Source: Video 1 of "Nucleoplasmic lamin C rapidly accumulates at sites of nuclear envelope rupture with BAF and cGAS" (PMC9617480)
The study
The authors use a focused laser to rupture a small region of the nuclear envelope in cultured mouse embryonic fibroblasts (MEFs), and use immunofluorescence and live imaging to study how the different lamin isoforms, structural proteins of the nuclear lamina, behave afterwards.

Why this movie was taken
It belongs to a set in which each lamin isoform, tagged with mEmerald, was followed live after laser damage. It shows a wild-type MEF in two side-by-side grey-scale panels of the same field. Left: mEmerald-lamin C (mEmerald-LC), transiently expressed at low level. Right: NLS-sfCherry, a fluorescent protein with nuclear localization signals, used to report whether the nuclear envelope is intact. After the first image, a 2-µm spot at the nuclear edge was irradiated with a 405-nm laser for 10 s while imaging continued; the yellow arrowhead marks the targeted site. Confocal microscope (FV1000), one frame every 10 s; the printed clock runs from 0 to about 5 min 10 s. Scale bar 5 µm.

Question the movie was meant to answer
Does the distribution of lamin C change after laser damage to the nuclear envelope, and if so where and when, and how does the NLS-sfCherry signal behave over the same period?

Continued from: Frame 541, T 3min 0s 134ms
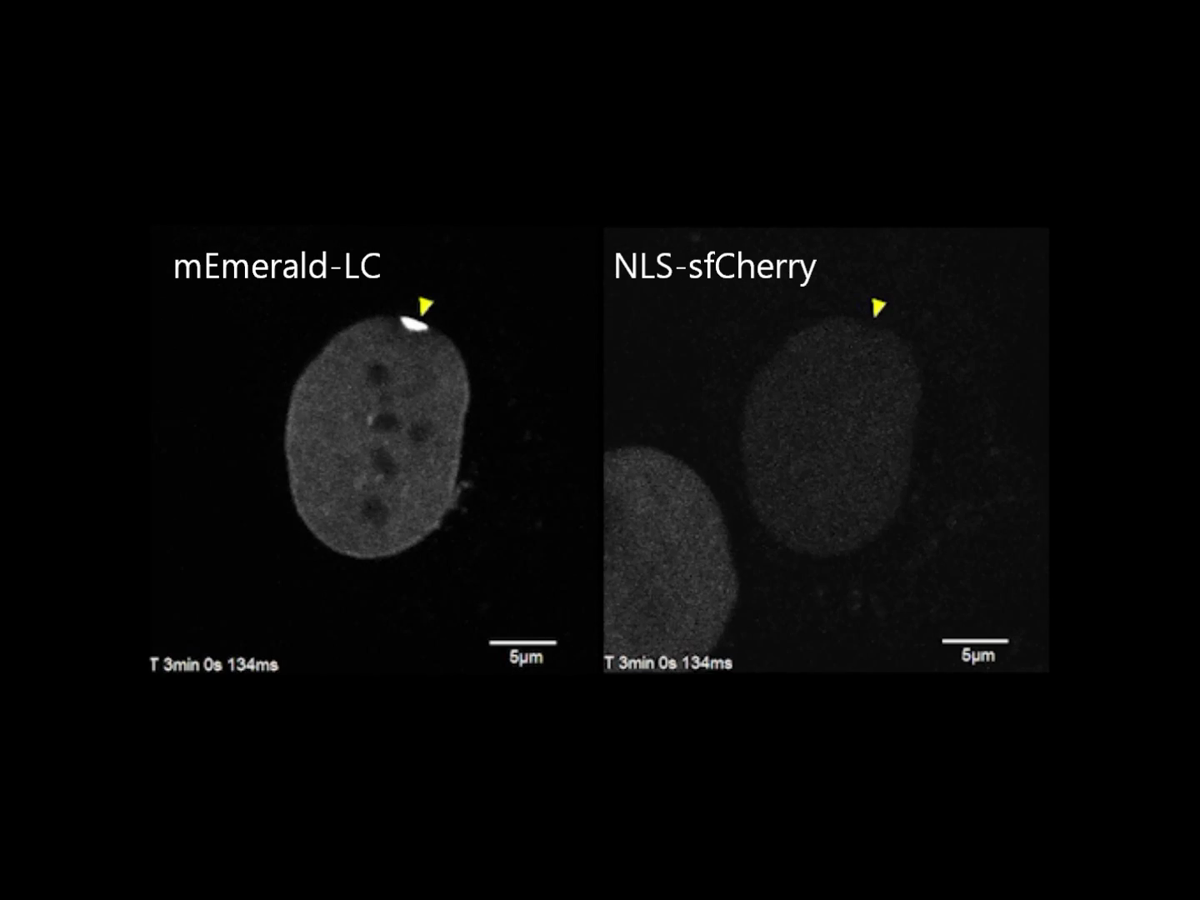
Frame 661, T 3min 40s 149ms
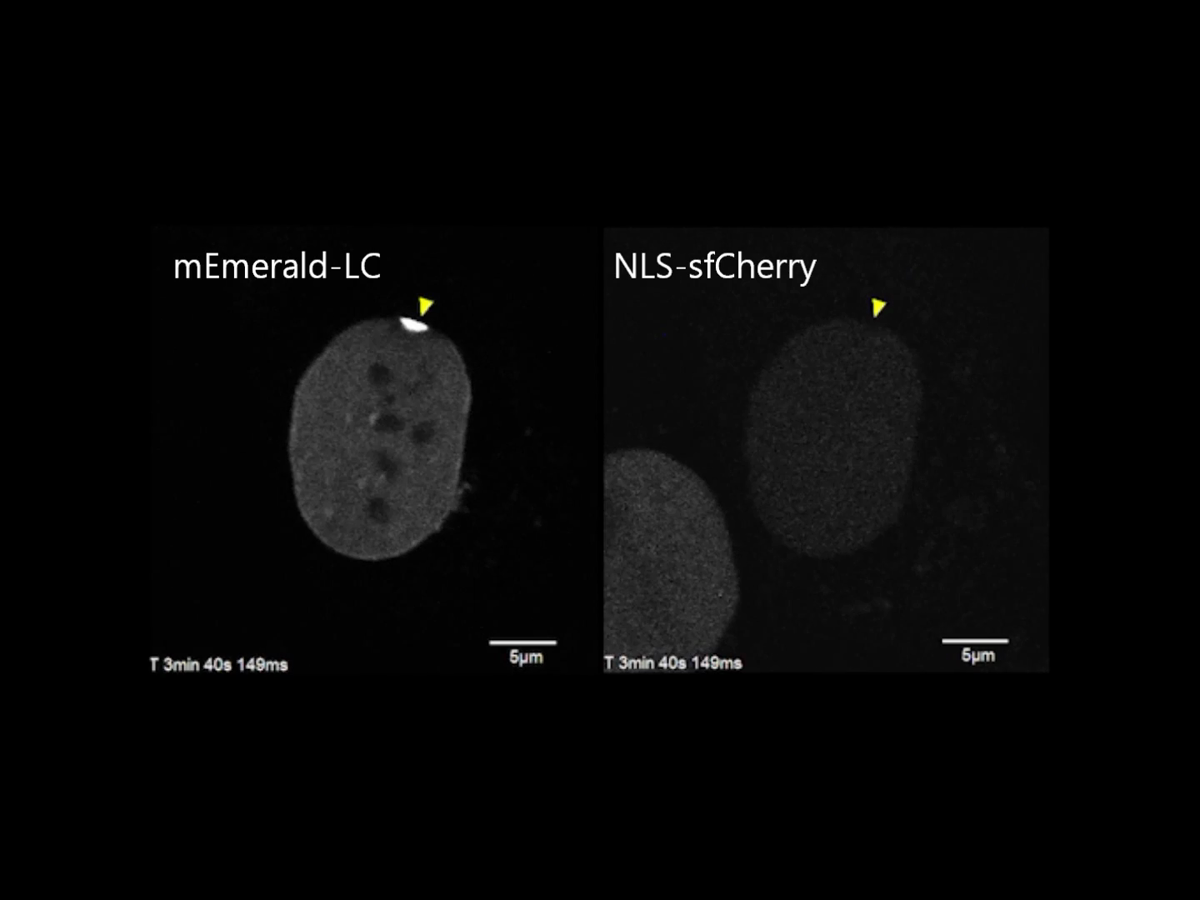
The wounded nucleus stays in nearly the same state: lamin C remains at the injury site and the imported reporter has not come back. The mEmerald-LC plaque keeps its compact wedge without growing along the rim or breaking up, so for about two minutes its retention has matched what stable binding or lamin assembly would give. The rim and the interior are both dimmer than at the start but now fade in parallel, as imaging bleaching would produce, so the plaque is no longer visibly draining the nucleoplasm. A substantial interior pool remains, so growth probably did not stop because the nucleus ran out of lamin C; limited binding sites remain the better guess. The nucleoplasm beside the plaque is still slightly dark.

NLS-sfCherry stays low and even. Its fall still slightly outpaces the neighbour's, but the gap between them is now widening much more slowly than in the first two minutes, and the cytoplasmic haze is fading. Net escape is therefore close to ending. A smaller hole, import that nearly offsets the leak, or a remaining pool bound inside the nucleus could each explain this; none has yet produced recovery.

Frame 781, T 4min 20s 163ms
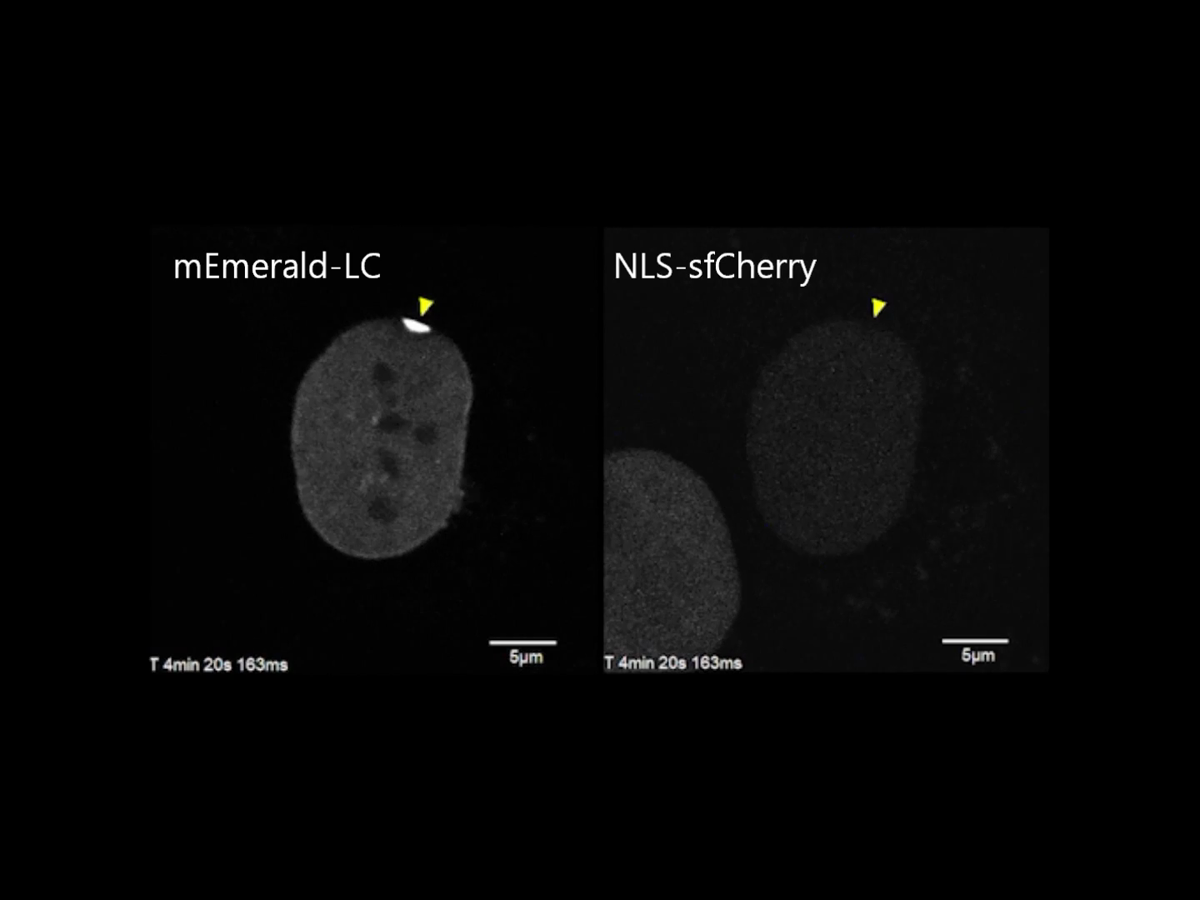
The wounded nucleus still retains its lamin C plaque and has not rebuilt its store of imported reporter. mEmerald-LC keeps the same compact wedge, neither creeping along the rim nor shedding into the nucleoplasm. It stays seated at the nuclear edge through the nucleus's slight shift, as expected if it is bound to chromatin or envelope there, although a shift this small is a weak test. Signal saturation still hides any exchange or slow loading. The rim elsewhere, the interior pool and the exclusion from the probable nucleoli all persist, so the lamin C response remains local.

NLS-sfCherry is low and even, while the untargeted neighbour stays clearly brighter. By 4 min 20 s, the wounded nucleus shows no net recovery. The plaque has now been in place for more than two and a half minutes, which makes it less likely that lamin C accumulation alone quickly restores nuclear compartmentalization. Whether the membrane is still open or import is weak remains unresolved.

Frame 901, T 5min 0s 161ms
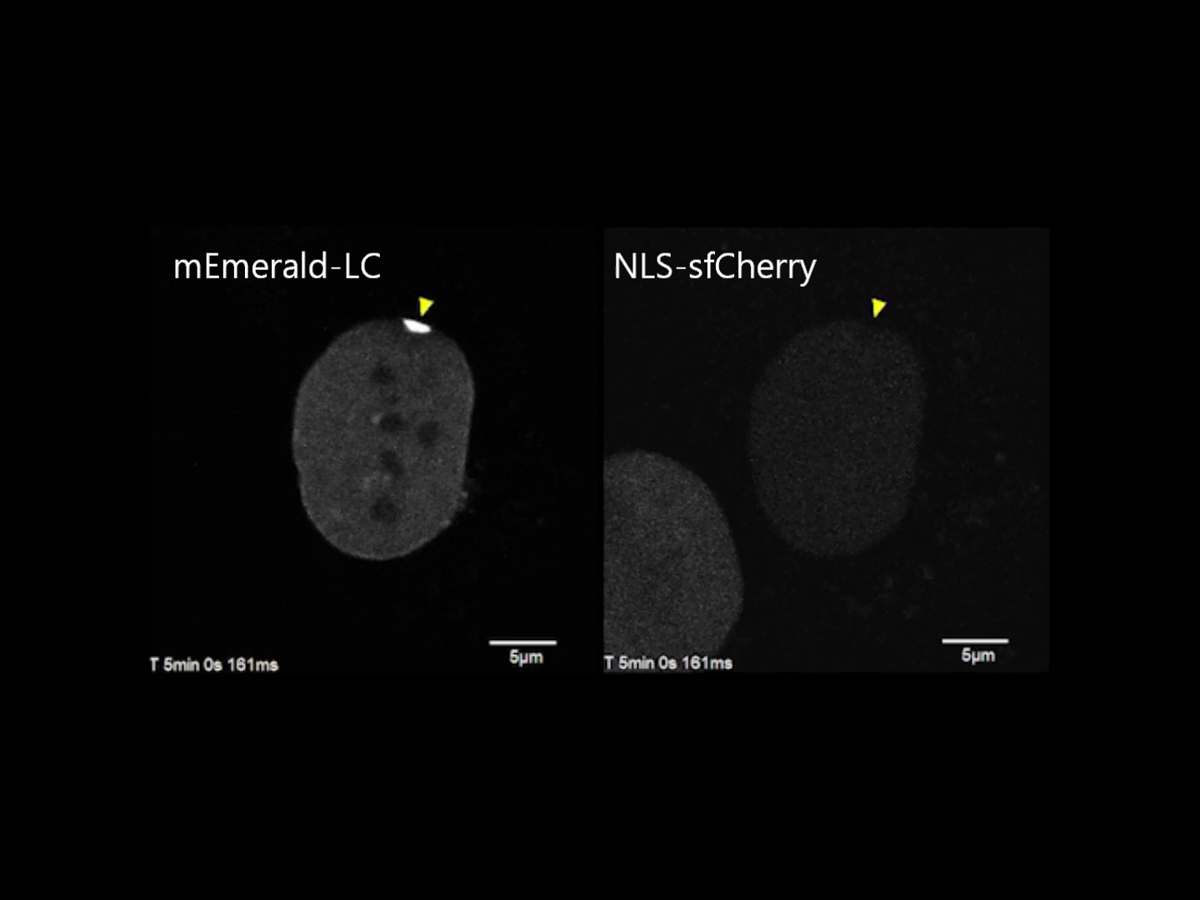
The wounded nucleus has not visibly changed: at five minutes it still holds lamin C at the injury and still lacks most of its imported reporter. The mEmerald-LC plaque stays compact and confined to the targeted edge. The interior pool persists at about half its starting brightness, and the rim far from the wound at rather more than half. Lamin C's visible response was therefore rapid, local capture within about 100 s, followed by more than three minutes of retention.

NLS-sfCherry remains far below the neighbour's level, but over these 40 s the two fade almost in step, so imaging bleaching can now explain nearly all of the decline and net escape has all but stopped. The nucleus also remains clearly brighter than its cytoplasm. Some import or nuclear binding may therefore persist, although thinner cytoplasm within the optical section adds to the contrast.

In related fibroblast work, laser wounds are considered harder to repair than compression wounds (PMC11645434), so five minutes may simply be too short. This movie shows that lamin C arrives well before any detectable recovery, but not whether it helps repair or when the membrane reseals.

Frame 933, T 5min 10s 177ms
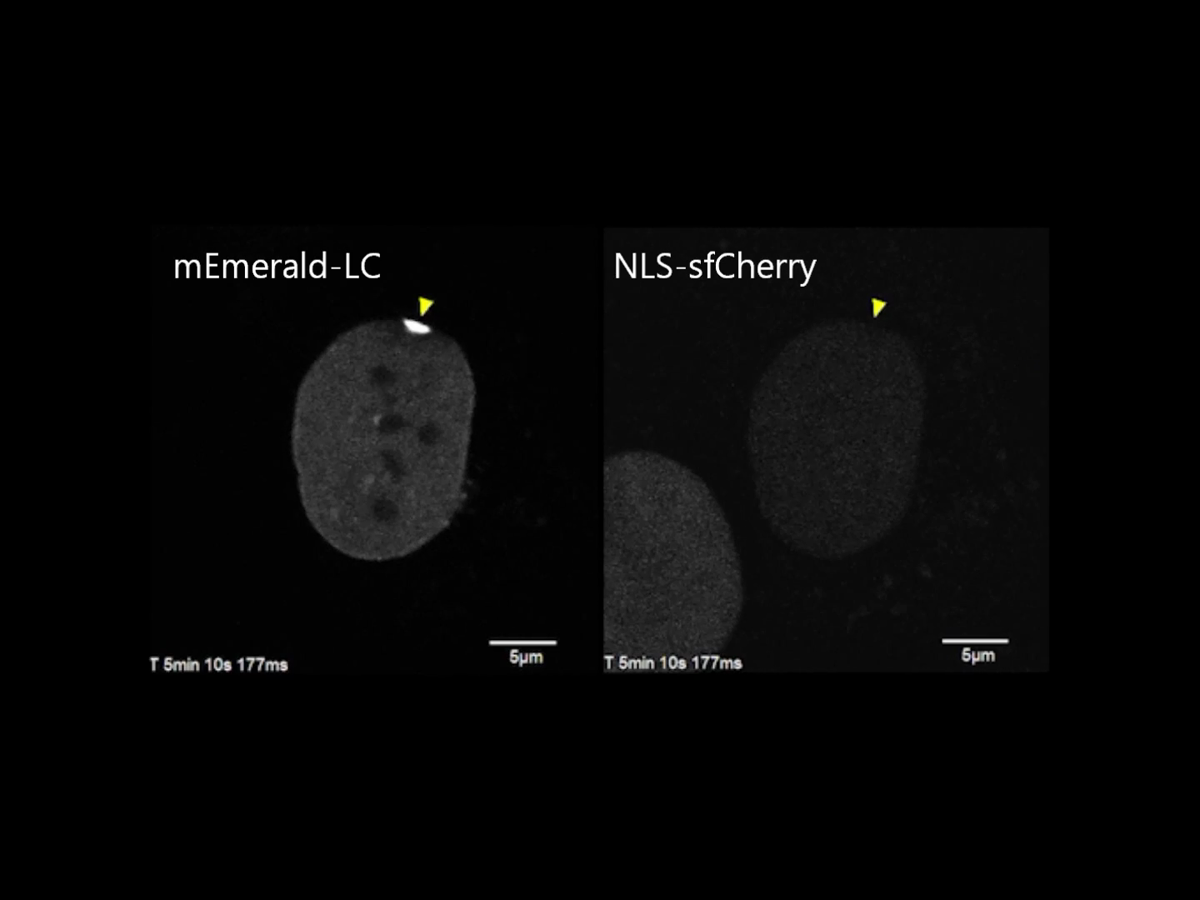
The wounded nucleus does not visibly change in these last 10 s. mEmerald-LC stays in the same compact plaque at the targeted edge, with slightly depleted nucleoplasm beneath it and a dim rim beside it. The slight softening of the rim and of small interior foci is no more than a small focus shift or noise would produce, so it is not evidence that the lamina is disassembling. NLS-sfCherry remains low and even, well below the untargeted neighbour.

The movie therefore ends with lamin C still locally retained and compartmentalization unrestored. Lamin C did redistribute: it was captured at the wound from about 30 s, probably from the nucleoplasmic pool, and held there after about 100 s. The reporter fell mostly within 20 s, through leakage and probably some bleaching by the beam, leaked on slowly for about three minutes, and never visibly returned. Whether the membrane has resealed stays open, because a closed envelope with weak import could look the same. Bleaching the plaque would test whether its lamin C still exchanges, and longer imaging would test recovery.

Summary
A sealed nuclear envelope and continuous import through its pores keep NLS-sfCherry inside the nucleus, while the lamina supports the membranes. At 0 s, this nucleus held its reporter, and mEmerald-LC formed a faint rim plus a large interior pool excluded from the probable nucleoli.

The laser breached the envelope. NLS-sfCherry fell by about 60% across the whole nucleus by 20 s, while the untargeted neighbour dimmed by only about 4%; the beam itself probably bleached part of it. Reporter then leaked on more slowly, falling faster than in the neighbour until about 3–3.5 min, and a faint haze of it appeared in the surrounding cytoplasm. mEmerald-LC first darkened at the wound, most likely from laser bleaching. It gathered there faintly by 30 s, formed bright streaks by 60 s and fused into a solid plaque by 100 s. This speed fits capture of mobile nucleoplasmic lamin C. A companion movie in which that pool was bleached first shows no bright deposit, and the rim beside the plaque stayed dim here. BAF is a likely captor from other work (PMC8909658, PMC11123513), not seen here.

From 100 s to 5 min 10 s, the nucleus kept the plaque close to the targeted spot, and its reporter never visibly returned.

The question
Yes, lamin C redistributes. It accumulates at the targeted edge, faintly from 30 s, clearly by 40–60 s and as a dense plaque about 2 µm by 1 µm by 100 s, then stays to the end. The rim elsewhere gains none visibly. NLS-sfCherry falls mostly by 20 s, drains slowly for about three more minutes, then fades in step with the neighbour and shows no recovery by 5 min 10 s. The 0 s, 20 s, 60 s and 100 s frames show the changes; those from 2 min 20 s to 5 min 10 s show retention.

The movie answers this clearly for one nucleus. It does not show when the membrane reseals, whether lamin C aids repair, or, because the plaque signal saturates, how much accumulates.

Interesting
The cytoplasm gains visible reporter only after the steepest nuclear loss: none by 20–30 s, a haze from about 60 s, strongest near 2 min. Laser bleaching of mobile reporter may account for much of the first drop, with leakage dominating later, but dilution or spread out of the focal plane could also hide early escape. The delay is moderately certain, its cause is not; test with the same irradiation inside the nucleus away from the envelope, and with a reporter photoconverted before rupture.

The rim and nucleoplasm beside the plaque stay depleted of lamin C for minutes. The rim fits stable lamina that does not refill after bleaching. For the nucleoplasm, ongoing capture, altered chromatin or a slow bleached fraction could explain it. The depletion is clear, its cause is not; test with a DNA label, FRAP of the plaque, and laser controls using an inert mEmerald protein.

The nucleus keeps its outline area almost unchanged despite losing most reporter, while shifting by nearly 1 µm. Intact lamina and chromatin may support it without a sealed barrier. The absence of collapse is clear in this section, but volume is not measured; test with 3D volumes in wild-type and lamin-deficient cells.

